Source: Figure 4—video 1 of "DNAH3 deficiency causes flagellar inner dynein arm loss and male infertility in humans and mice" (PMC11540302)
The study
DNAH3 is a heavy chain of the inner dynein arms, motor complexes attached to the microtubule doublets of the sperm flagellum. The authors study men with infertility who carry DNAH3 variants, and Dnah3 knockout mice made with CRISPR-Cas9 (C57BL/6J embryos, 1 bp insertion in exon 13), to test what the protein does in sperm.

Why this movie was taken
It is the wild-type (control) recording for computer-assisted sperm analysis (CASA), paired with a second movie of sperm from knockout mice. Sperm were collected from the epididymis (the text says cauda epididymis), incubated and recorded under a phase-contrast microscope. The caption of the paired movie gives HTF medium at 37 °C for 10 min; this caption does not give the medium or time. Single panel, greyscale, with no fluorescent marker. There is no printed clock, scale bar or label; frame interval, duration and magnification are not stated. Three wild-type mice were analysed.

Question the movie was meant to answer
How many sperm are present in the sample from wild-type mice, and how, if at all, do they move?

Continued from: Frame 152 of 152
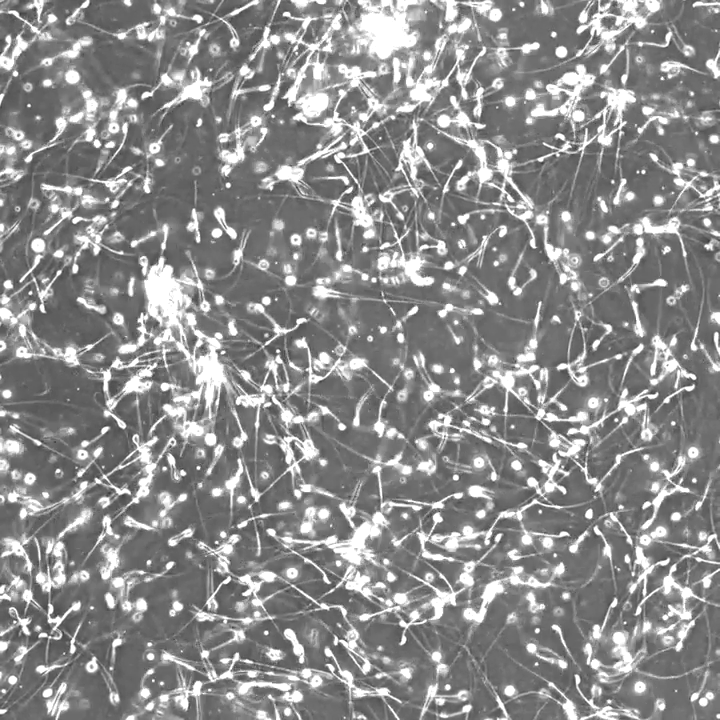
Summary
Wild-type flagella beat throughout. In known flagella, dyneins slide tethered microtubule doublets using ATP, and the sliding becomes travelling bends; outer arms mainly set beat frequency, and inner arms, DNAH3's class, the size and shape of the bend (PMC6208767). From frame 1 the field is densely filled with sperm. By frame 16 many have changed position or orientation while nearby round bodies stay put, so bulk flow is not moving them. Motility is graded: one sperm swims past a row of three round bodies by about frame 60, and a slower one, swinging its front widely, follows past the same row between about frames 16 and 104 and reaches a small stationary group by about frame 139. Another hooks and straightens without leaving before frame 152. Others look still.

Two linked clumps travel together, the large core moving between four and five of its own widths from frame 1 to 152. They start slowly, move faster from about frame 81, keep nearly the same spacing and turn as a pair by about 55 degrees. The row of round bodies and another large aggregate near the field's edge hardly move. Many outward-pointing sperm beside the clumps also stay put and are left behind, so they are probably bystanders. Flagella in the clumps probably supply the thrust.

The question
The wild-type sample contains abundant sperm, at least hundreds in the field (frames 1, 44, 81, 115 and 152), and many move. Free cells enter, leave and reorient in the open lanes (frames 1–16, 56 and 81), some swim forward over long stretches (frames 29–127), and some bend without progress (frame 152). Some show no visible movement.

The movie clearly shows abundance and motility, but answers the question only partly in quantitative terms. Crowding, round bodies and clumps prevent a reliable count. Every fifth stored frame repeats the one before, and without a scale or frame interval I cannot give concentration, speed or progressive fraction. In the paired knockout recording nearly everything stays in place: about 89% of the bright spots of its first frame remain bright at the same place for at least nine-tenths of the recording, against about 22% here. These spots include round bodies and can be refilled by crossing cells, so the figures compare movement in two fields rather than count motile sperm.

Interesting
1. Two linked sperm clumps travel and turn together (frames 1, 44, 81, 115 and 152). I am confident of the movement, less so of its cause: combined flagellar thrust, or pulling by unseen strands or local flow. In deer mice, sperm joined by their heads push against one another in larger groups, and groups of more than twenty are often immotile (PMC4123693), so travel by clumps this large is notable. Track clumps alongside inert beads, then reversibly stop beating; clumps of knockout sperm would test whether DNAH3 matters.

2. The clumps' internal arrangement is unresolved. Outward-facing heads around them (frames 81 and 141) mostly stay fixed as the cores pass, so they do not prove tail entanglement, while rounded fronts at the large clump's leading edge (frames 127–152) suggest some members face forward. My confidence is moderate for the first point, low for the second. Label heads and tails, image in three dimensions, and compare dilution or gentle dispersal.

3. Strong bending can give little progress. A wide-swinging sperm advances slowly but steadily (frames 29–127), whereas another bends repeatedly in place (frame 152). I am fairly sure of both, unsure whether the second is attached to glass or neighbours. A short recording could score both as non-progressive. Record diluted sperm at high speed in non-stick chambers, scoring beating separately from progression.

